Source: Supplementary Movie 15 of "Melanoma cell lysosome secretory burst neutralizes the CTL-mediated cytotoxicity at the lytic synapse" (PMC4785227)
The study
The authors put human CTL together with target cells in culture and film the contact (the lytic synapse), to ask how the melanoma cell side behaves during CTL attack and whether its late endosomes/lysosomes play a part. In some cells they silence SNAP-23, a SNARE protein known to mediate lysosomal vesicle exocytosis.

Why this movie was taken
It is a control for the SNAP-23 silencing. The target is a D10 human metastatic melanoma cell transfected with non-targeting shRNA and pulsed with the antigenic peptide the CTL recognises. The CTL was preloaded with avidin-sulforhodamine, which marks its lytic granules (red). Avidin-Alexa488 (8 µg/ml) is in the medium and binds proteoglycans exposed at the cell surface when lysosomal vesicles fuse; it is shown in pseudo-colour as an intensity scale. Both are laid over a grey transmitted-light image in one panel. Spinning-disk confocal; printed clock 00:00 to 22:00, in minutes; frame interval not stated. Scale bar 5 µm.

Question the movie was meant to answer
While the two cells interact, does the pseudo-colour signal on the melanoma cell change, where and when, and how does this relate to the position of the red granules in the CTL?

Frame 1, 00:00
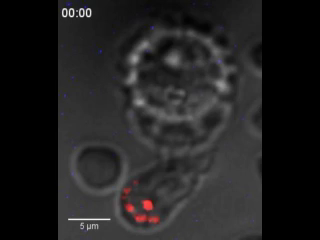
A cytotoxic T lymphocyte (CTL) has just reached its target, a peptide-pulsed D10 melanoma cell, but its killing machinery is not yet aimed. The elongated CTL touches the underside of the larger, rounded, rough-edged melanoma cell with its narrow leading end. Its sulforhodamine-loaded lytic granules sit at the opposite pole, probably in the uropod that trails a crawling T cell.

In other CTLs, T cell receptor recognition of peptide–MHC stops migration and draws the centrosome to the synapse. Granules travel along microtubules toward it and fuse there, releasing perforin, which makes pores in the target membrane, and granzymes, which enter and trigger death. Targets can respond too: calcium entering through damaged membrane can drive lysosomes to fuse with the surface, a known repair route that may also interfere with perforin.

Avidin-Alexa488 in the medium tests for that response, because lysosomal fusion exposes proteoglycans that it binds. With non-targeting shRNA, the melanoma cell should keep its SNAP-23 and the exocytosis that depends on it. For now only scattered specks appear, also away from the cells, and none concentrate at the contact, so lysosomal exposure there is not detectable. This gives a baseline from before granule polarization.

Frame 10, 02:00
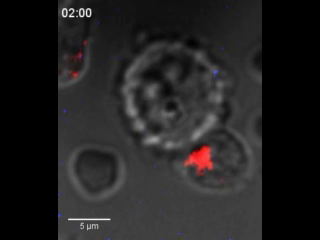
The CTL has committed to its target and turned its lytic granules toward it. For over a minute it stays elongated, with granules at the far pole while its front probes the melanoma cell. Between 01:12 and 01:36 it shortens and rounds up, and the granules gather into one mass with a strand reaching toward the target; by 02:00 that mass lies against the contact. Another granule-bearing CTL passes close by, but this is most likely the same cell throughout. In other CTLs, strong receptor signalling draws granules along microtubules by dynein to the centrosome, which docks at the synapse; the compaction fits this, though the centrosome is unmarked.

The melanoma cell pushed out large, short-lived lobes, probably blebs, before the granules arrived, so these do not show a lethal hit.

Avidin-Alexa488 remains undetectable at the synapse. One small spot persists on the melanoma edge away from the contact, so granule arrival has not yet brought visible lysosomal exposure there.

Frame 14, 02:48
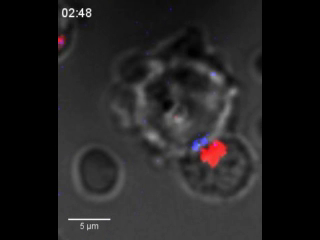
The melanoma cell has probably begun exposing lysosomal contents exactly where the CTL's granules have docked. Avidin-Alexa488 first concentrates at the contact by 02:24, as a small patch beside the granule mass, and by 02:48 it has spread into a cluster along the melanoma side of the synapse. The old spot on the far melanoma edge stays small, so the response is local.

The signal follows granule arrival within about half a minute. This order fits perforin pores admitting calcium, which would trigger nearby lysosomes to fuse with the membrane, but neither pores nor calcium are seen here. CTL granules also carry proteoglycans, so some binding could come from their release; the granule mass remains compact, without obvious depletion.

Between 02:24 and 02:48 the melanoma cell also throws out large lobes on the side away from the CTL, probably blebs from cortical contraction. Since it blebbed before granule docking, they still do not prove a lethal hit.

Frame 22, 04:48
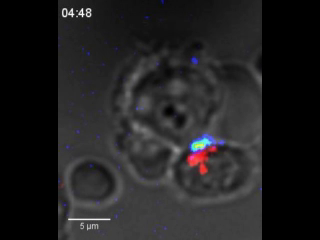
The melanoma cell probably keeps fusing lysosomes at the synapse, with exposed material building up faster than it is cleared. Avidin-Alexa488 extends from a patch to a continuous band along the contact by 03:12–03:36, then mainly gains intensity, reaching a bright central core by 04:48. The rest of the melanoma edge shows no comparable rise, so exposure stays opposite the docked granules.

In the CTL, the granule mass spreads against the contact, with a branch trailing inward, and looks smaller by 04:48. Some granules may have been released, or moved out of the optical section, so a CTL contribution to the avidin signal is harder to exclude, although its band lies mostly on the melanoma side.

The melanoma cell repeatedly inflates large, clear blebs at changing sites, and several collapse within about half a minute. This suggests the cortex still contracts and reseals to the membrane: the cell is strained, perhaps by perforin damage, but not visibly lysed.

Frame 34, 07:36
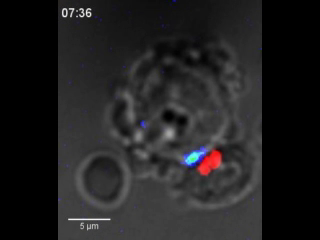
The melanoma cell keeps its exposed lysosomal material confined to the synapse, but the steady build-up has ended. Avidin-Alexa488 at the contact weakens and shrinks from 04:48 to about 05:36, stays patchy through 06:24, and is brighter again by 07:12 without exceeding its earlier peak. Exposure may now be roughly balanced by endocytosis or shedding, perhaps with another burst of fusion, though drift in focus could cause similar swings.

The CTL remains polarized. Its granules look fragmented at 06:24, then form a large compact mass by 07:12, so their smaller appearance at 04:48 was probably rearrangement or focus rather than lasting depletion. The mass now sits partly to one side of the avidin patch, which argues that the signal is not simply granule contents and fits material held on the melanoma membrane.

Large blebs still inflate and retract until 06:24; by 07:36 only smaller, rough protrusions remain. The melanoma cell keeps its outline and internal structure, with no visible lysis.

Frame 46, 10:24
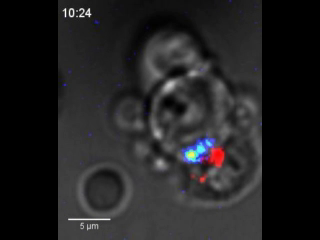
The melanoma cell now looks more severely strained, while its lysosomal exposure remains restricted to the synapse. By 08:48 Avidin-Alexa488 extends farther along the contact, and by 10:00 a brighter focus has formed at the end away from the main granule mass, still present at 10:24. Further lysosomal fusion is probably outpacing removal again, although clustering of exposed material or focus could contribute.

The CTL keeps most of its granules docked, but a thin strand and a few separate granules lie deeper by 10:24. The offset between the granules and the brightest avidin again favours material on the melanoma membrane.

The quiet spell at 07:36 was only a pause in blebbing. Large blebs reappear, one persisting or being renewed from 08:48 to 10:00, and by 10:00 several surround a smaller, rounder cell body. Strong cortical contraction is probably pushing cytoplasm outward. This could be early granzyme-driven apoptosis, but the cell was already blebbing before attack and its body still has a distinct outline, so death is not established.

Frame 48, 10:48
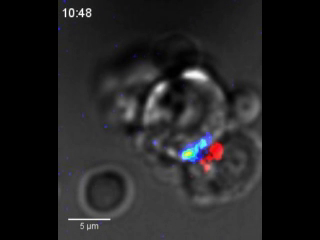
The melanoma cell is still contracting hard and rearranging its blebs, while lysosomal exposure at the synapse holds rather than rises. In 24 seconds the large lobe opposite the CTL disappears, leaving only a faint outline there, and a broad, uneven protrusion appears along the neighbouring flank. The lobe may have been pulled back as actomyosin rebuilt beneath its membrane, though it could also have swung out of focus. The cell body keeps a sharp rim and visible contents, so gross lysis still is not evident.

The Avidin-Alexa488 band keeps its length and its brightest focus at the end away from the main granules. Exposed material is therefore probably held there, or replaced as fast as it is lost. A small spot is again visible on the melanoma flank beyond the band, where a similar one has come and gone since 06:48. It may be a minor, recurring site of exposure or a speck moving through focus, and it does not show spreading exocytosis.

In the CTL, the deeper granules now lie closer to the main mass in a short chain, consistent with continued transport toward the synapse.

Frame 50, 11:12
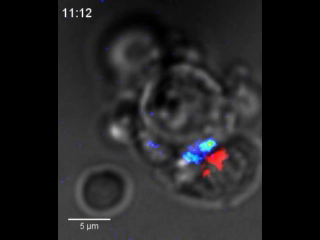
The melanoma cell keeps its lysosomal exposure at the synapse but redistributes it there. In 24 seconds the continuous Avidin-Alexa488 band resolves into two patches: the focus at the end away from the main granules fades, while the other end, facing those granules, becomes brightest. The peak is no higher overall, so fresh fusion opposite the granules, with removal at the old focus, is possible, but so is exposed material sliding in the membrane or a tilt in focus, since the cell's rim also changes contrast.

The flank spot beyond the band has grown into a small, dim cluster of about 1 µm², the clearest exposure outside the synapse so far. Limited local exposure, or material displaced from the synapse, is now plausible.

In the CTL, most of the granule chain has joined the docked mass, leaving one small group apart. The signal still lies mainly on the melanoma side.

The melanoma cell inflates a large, round bleb opposite the synapse, yet its body keeps an outline and internal structure, so lysis is still not evident.

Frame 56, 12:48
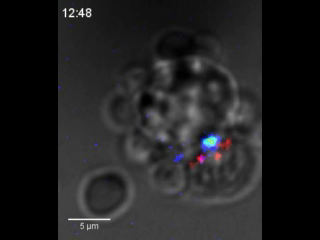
The melanoma cell loses much of its visible exposed lysosomal material and keeps one compact patch, while the CTL's granule signal suddenly drops. At 11:36 Avidin-Alexa488 still forms a band along the synapse; from 12:00 its far end dims while the part facing the main granules stays bright, and by 12:48 a strong patch and a small detached remnant are left. The labelled area falls by over a third between 12:24 and 12:48 and the peak is no higher than at 11:12, so removal or loss from the section explains more than clustering, and a new large burst does not fit. The flank cluster, two spots at 12:00, also fades by 12:24.

The CTL's granule mass loosens by 12:24 and within 24 seconds breaks into small groups strung along the contact, covering about 2 µm² instead of 6. Some release could be included, but an earlier, smaller loss recovered, and granules may have left the optical section. Avidin overlaps one fragment, so exposed granule contents may add slightly to the signal.

The melanoma cell's large bleb lasts until 12:24, then gives way to several smaller ones, one beside the CTL. Its interior turns coarser and the pair of dark bodies seen inside it for most of the attack is no longer resolved, so its contents have probably shifted or turned. Its outline persists, without clear lysis.

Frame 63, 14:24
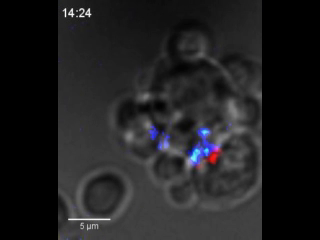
The melanoma cell's exposed lysosomal material spreads beyond one compact patch and about doubles in visible area. Avidin-Alexa488 stretches along the synapse by 13:36. At 14:00 its brightest focus is at the end away from the granules, while a weaker arm reaches toward the melanoma body; by 14:24 this has broken into branched patches. On the flank, where a small cluster was seen at 11:12–12:00, a dimmer group returns at 13:36 and strengthens near the base of blebs. The total area rises from about 5 to 11 µm² without a lasting rise in peak. Fresh fusion at several places fits, but blebbing may also drag labelled membrane or bring it into the section. The inward arm could be endocytosis or surface outside the focal plane.

The CTL regathers its visible granules into a compact docked mass by 13:12, but this stays near 2 µm², about a third to two-fifths of the area at 12:24. Much of the mass has therefore left the section or been released. Release alone would hardly explain it, since human CTLs fused only about five small granules per cell in other work (PMC4546685). Most avidin remains beside the granules, on the melanoma side.

Rounded blebs now crowd the melanoma cell and its interior contrast flattens, consistent with worsening injury, perhaps early apoptosis. Much of its rim persists, so lysis is not established.

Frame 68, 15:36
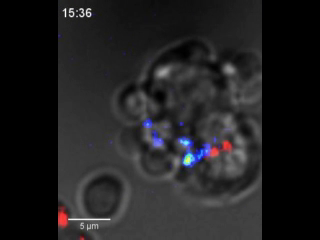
The melanoma cell again concentrates its exposed lysosomal material at the end of the synapse away from the CTL's granules. Avidin-Alexa488 there brightens by 14:48 and stays intense through 15:36, while the inward arm shrinks to a compact patch. The total labelled area ends where it began, near 11 µm², so clustering of existing material fits, though local fusion could add to it.

The flank group brightens into two distinct foci by 15:12, then dims by 15:36. It has been present in every frame since 13:36 and stays beside the bleb bases, so it is more than a passing speck; whether it formed by local exocytosis or by folding of labelled membrane is not shown.

The CTL's granule mass stretches along the contact by 15:12 and splits into two clusters by 15:36, one farther along the contact. The granules remain at the synapse and keep the reduced area seen since 12:48, so this is rearrangement rather than proven release. The brightest avidin, still apart from them, remains better explained by melanoma membrane.

The melanoma cell replaces the rounded bleb opposite the synapse with a broad dome, so its cortex probably still remodels. Its outline persists, without clear lysis.

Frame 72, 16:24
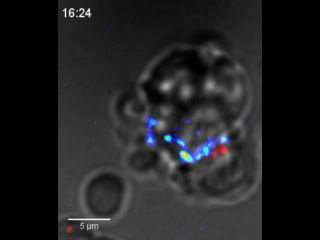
The melanoma cell now shows lysosomal material along more of the synapse, including the stretch facing the CTL's granules. The bright Avidin-Alexa488 focus at the end away from them persists, while the band strengthens and by 16:24 a new patch appears beyond its other end, beside the granules. The labelled area grows by about half in 48 seconds, from about 11 to 17 µm². Gains at several places with no loss at the main focus favour some fresh fusion over clustering alone, though movement of labelled membrane into the section could contribute.

The flank group has also brightened again and has now lasted almost three minutes; whether it arose by local exocytosis is still unclear.

The CTL keeps its two granule clusters in line along the contact at 16:00, so docking is maintained. They look smaller at 16:24, about a quarter of the area they covered at 12:24, which fits further release or movement out of the section.

The melanoma cell swells its dome into a broad, smooth contour, probably as blebs expand or merge, and its interior turns coarser. Injury is probably worsening, but the rim remains without clear lysis.

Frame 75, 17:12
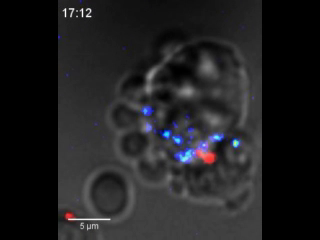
The CTL moves its granules along the synapse toward the melanoma cell's main site of lysosomal exposure. By 16:48 they form a compact mass nearer that focus, and by 17:12 an arm touches the Avidin-Alexa488 patch. They regain the area seen at 16:00 but remain under half of that at 12:24. The CTL is probably re-aiming its granules, though the twisting contact could also carry them.

The melanoma cell shows exposed material along nearly the whole contact by 16:48, including a new bright spot at its far end, where the outlines of the two cells meet. This spot could be exposed membrane seen edge-on at the contact rim, membrane stretched along the CTL, or CTL material. The exposed material then breaks up rather than grows: the main focus broadens and dims, and the band resolves into separate patches by 17:12, which suggests removal or tearing of labelled membrane, or a focus shift. Dim specks inside the melanoma outline may be endocytosed or out-of-plane surface material.

The melanoma cell inflates a large round bleb by 16:48 and loses it by 17:12, while several rounded blebs crowd its flank. Its cortex still remodels, without clear lysis.

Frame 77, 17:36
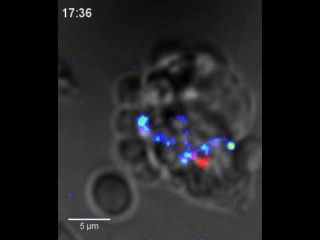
The melanoma cell now carries its strongest exposed lysosomal material at the two outer ends of the labelled region, rather than beside the CTL's granules. At the bleb bases, two dim Avidin-Alexa488 foci draw together and brighten into one patch stronger than the old main focus, which shrinks to two small spots. Merging alone could concentrate the signal; local fusion may add to it, but this group has brightened and faded before.

The bright spot at the far end of the contact persists and is now joined to the synaptic band by a dim strand that runs along the contact line. The spot and strand are therefore most simply read as the outer part of the labelled synapse, although stretched membrane is also possible. The dim interior specks form a loose chain running from the synapse, as a membrane fold or endocytic uptake might.

The CTL keeps its granules docked, and their arm now overlaps avidin, so released granule contents may contribute there.

The melanoma cell's upper rim loses its sharpness while its side bulges, so injury may be worsening, though a focus shift could do this; lysis remains unproven.

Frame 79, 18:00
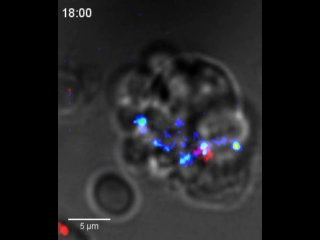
The CTL's granules and the melanoma cell's exposed lysosomal material now meet at one point of the synapse. The compact granule mass breaks into two arms around an Avidin-Alexa488 patch that brightens and largely overlaps them. Fresh melanoma exocytosis opposite the granules could do this, but so could granule release exposing the CTL's own proteoglycans, or membrane folding over the granules. For this patch, the earlier offset argument for a purely melanoma source no longer holds.

Elsewhere the exposed material mostly persists. The two small spots of the old main focus join, the bleb-base patch shrinks slightly, and the interior specks stay dim and scattered, so there is no general burst.

The melanoma cell shows a rounded, textured lobe just above the synapse. The bright spot at the far end of the contact shifts outward by about half a micrometre along the lobe's base, as the rim of a widening contact or a stretched membrane would. The upper rim is sharp again, so its blurring at 17:36 was probably reshaping or focus rather than worsening injury; lysis is still not evident.

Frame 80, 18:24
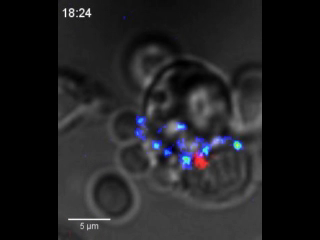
The melanoma cell contracts into a rounder, smaller body and sheds none of its exposed lysosomal material, while the CTL regathers its granules. Within 24 seconds smooth spherical blebs stand out around a strongly outlined body, including a new large one at its top, and the textured lobe above the synapse is gone. Strong cortical contraction probably drives this. The coarse, high-contrast interior fits advancing injury, perhaps apoptosis, but focus also affects it and the intact rim argues against lysis.

The CTL's two granule arms become one compact mass, now between two Avidin-Alexa488 patches and barely overlapping either. The overlap at 18:00 was therefore brief and probably mostly positional, although material already released could remain at the contact.

Avidin brightens at the old main focus and in one interior speck, but the bleb-base patch splits and dims. This mixed change favours redistribution on folding membrane, with local fusion still possible. The spot beside the CTL stays bright and linked to the band.

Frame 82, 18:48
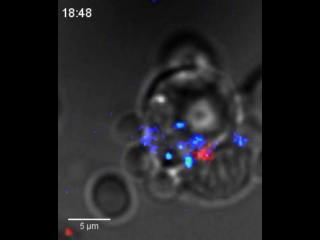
The melanoma cell keeps its exposed lysosomal material at the synapse while the pattern shifts again, and the CTL's granules loosen without leaving. The compact granule mass spreads into a ragged, dimmer cluster along the contact. Some granules may have been released, but the cluster covers at least as much area as before, and only a speck of Avidin-Alexa488 overlaps it, so no large release is evident.

On the melanoma side, the main focus stays bright and a small neighbouring spot sharpens. The patch above the granules seems to shift inward and broaden, and the bleb-base foci blur into a dim, wide patch. With losses beside gains, redistribution on moving membrane still fits best. The strand to the spot at the far end of the contact nearly vanishes as that spot dims and spreads, so the outer part of the synapse may be losing its label or turning out of focus.

The melanoma cell's top bleb changes position or is replaced, while the flank blebs remain. Part of the rim blurs, but lysis is not shown.

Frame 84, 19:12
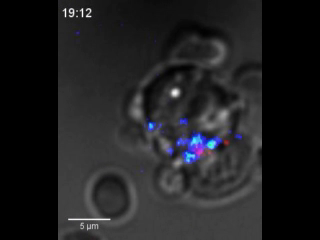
The melanoma cell now exposes lysosomal material most strongly around the CTL's docked granules, probably through some local fusion at the synapse. A bright Avidin-Alexa488 patch appears within 24 seconds at the granules' outer side, where only faint specks lay before. The patch above them also brightens, and the old main focus broadens. Meanwhile the bleb-base patch shrinks to one spot, the interior speck dims, and the spot at the far end of the contact nearly disappears. The total labelled area therefore falls, from about 17 to 14 µm², and folding of labelled membrane or a focus shift could account for part of this.

The CTL's granule signal shrinks to a small core overlapping avidin, a faint trace and a separate cluster farther along the contact. Gain of avidin beside this loss also fits granule release exposing CTL proteoglycans, but overlap with avidin hides some granules, and movement out of the section is possible.

The melanoma cell remodels its flank blebs and extends an elongated one at its top. Its interior changes texture, perhaps with injury, while much of its outline persists; lysis is still unproven.

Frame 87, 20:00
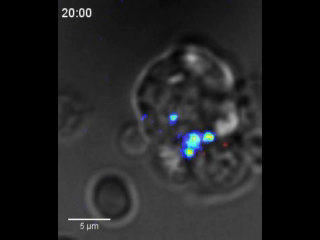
The melanoma cell has probably added freshly exposed lysosomal material at the synapse, just as the CTL's granules nearly vanish from view. At 19:36 the granules regather into a small compact mass, about 1 µm², under the inner end of the Avidin-Alexa488 band, well below what was visible at 18:48. By 20:00 only one separate granule cluster and a faint trace remain, while avidin condenses into three bright foci, stronger than at 19:12. One focus lies beside the lost mass, which fits granule release, either provoking melanoma exocytosis or exposing CTL proteoglycans. Movement out of the optical section is just as possible, since granules have disappeared and returned before and the texture of both cells changes.

The interior speck brightens steadily while the bleb-base spot fades, so exposure is again concentrated mainly at the synapse; that speck could be endocytosed or folded membrane.

The melanoma cell retracts its top bleb by 19:36, then swells into a smooth dome with a flatter, grainier interior. Injury may be advancing, but a continuous rim argues against lysis.

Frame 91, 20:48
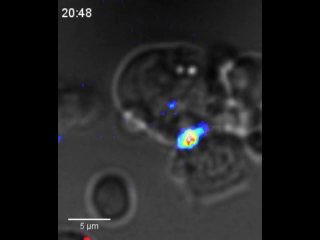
The melanoma cell has probably exposed more lysosomal material at the synapse, now concentrated in one dominant patch. By 20:24 the three Avidin-Alexa488 foci merge around a core far brighter than any of them, and the whole patch gains intensity. Merging or a focus shift could contribute, but fresh fusion fits well. By 20:48 the core shrinks and the inner arm dims, so the burst is already easing. The interior speck has faded, which gives no support to continuing uptake there.

The CTL's last separate granule cluster dims and is gone by 20:48, with no granules visible at the contact. Release could explain this and add CTL proteoglycans to the patch, but granules may again have left the optical section.

The melanoma cell spreads into a broad, smooth dome away from the synapse as its flank bleb flattens, and its interior loses texture. Swelling from worsening injury is possible. The rim stays sharp on that side, but is unclear beside the neighbouring cells, so lysis remains unproven.

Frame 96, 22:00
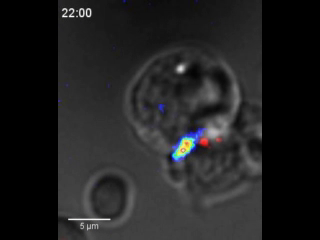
The melanoma cell ends the movie with its exposed lysosomal material still held at the synapse, while the CTL shows only a remnant of its granules. Granules reappear faintly at the contact by 21:12 and 21:36, then form a distinct cluster with a smaller one beside it by 22:00. Their absence at 20:48 was therefore at least partly rearrangement or focus. Even so, they cover about 1.3 µm², against about 7 µm² just after docking and about 2 µm² for most of 12:48–18:48, so the visible load has fallen in steps. Movement out of the section and release could both contribute; in other work human CTLs fused only about five granules per cell and kept others at the synapse (PMC4546685).

The bright Avidin-Alexa488 core has lost intensity by 21:12, then the patch lengthens along the contact, with two small peaks by 22:00. Its inner arm dims, brightens and dims again. This fits retention and redistribution, with any further fusion roughly balancing loss. The returning granules lie beside the patch, again favouring mainly melanoma membrane as its source.

The melanoma cell draws its dome into a rounder body with few blebs, so its cortex probably still remodels. Large light and dark areas inside suggest injury or vacuolation, but by 22:00 the rim is continuous: after about 20 minutes of granule docking, lysis is not evident.

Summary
A cytotoxic T lymphocyte (CTL) kills by moving lytic granules to its contact with a target and releasing perforin and granzymes there. A damaged target can fuse lysosomes with its surface, a known calcium-triggered repair response.

At 00:00 the CTL touches the melanoma cell with its granules at the far pole. It rounds up between 01:12 and 01:36, and its granules lie at the contact by 02:00. Avidin-Alexa488 appears there by 02:24, forms a band by 03:12–03:36 and brightens to 04:48. It then weakens and recovers, and the bright focus shifts along the synapse. The labelled area is about 5 µm² near 08:00 and 5 again at 12:48, but spreads to 17–18 µm² by 16:24–18:48 along the contact and onto the flank beside bleb bases. After 19:12 the signal contracts to the synapse, reaches a very bright core at 20:24 and remains strong, over about 9 µm², at 22:00.

The CTL's granules scatter and regather, but their visible area falls in steps: about 7 µm² after docking, 6 at 12:24, 2 from 12:48, almost none at 20:00–21:36 and 1.3 at 22:00. The melanoma cell blebs for most of the movie, then ends rounder with a continuous rim and no evident lysis.

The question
Yes. The melanoma cell shows almost no avidin signal until the granules dock, then gains it at the synapse within about half a minute (00:00, 02:00, 02:24, 02:48). The signal stays mainly opposite or beside the granules, often peaking a little away from them (10:24, 15:36, 22:00); flank and interior patches, strongest from 16:24 to 18:48, are exceptions. Timing and place are answered clearly for this one pair. A second control pair in Supplementary Movie 14 also gains avidin at the contact, while sampled frames of unpulsed cells with CTL (Movie 7) show no such build-up.

The source is answered only partly. The offset favours melanoma membrane, but overlap at 18:00 and the falling granule signal leave room for CTL proteoglycans. Neither a role for SNAP-23 nor protection from killing can be judged from this pair without quantified silenced cells and a perforin or death readout.

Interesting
The melanoma cell blebs before granules dock, yet looks smoother and nearly bleb-free at 22:00. The Movie 14 cell also has small blebs before contact, blebs more during attack and ends smooth and round. Early blebbing may therefore be its own contractility, and the late change may mean recovery or swelling before death. The change is clear, its meaning uncertain. Longer filming with calcium, membrane-integrity and caspase reporters, plus perforin-deficient CTL, would separate these.

Avidin outside the synapse starts as a small flank spot seen on and off from 06:48, forms a cluster at 11:12–12:00, returns at 13:36 and grows until about 18:24, then fades. It could be a second site of lysosomal fusion or labelled membrane carried and folded there; the movie does not decide. Volumetric imaging with pH-sensitive LAMP1 in the melanoma cell would show new fusion directly.

The visible granule area drops by almost two thirds in the 24 seconds before 12:48 and does not recover, and the avidin area roughly triples over the next four minutes. Granule release driving more melanoma exocytosis would fit, but so would granules and membrane turning through the optical section. Confidence is low; volumetric granule counts with a fusion reporter would tell.

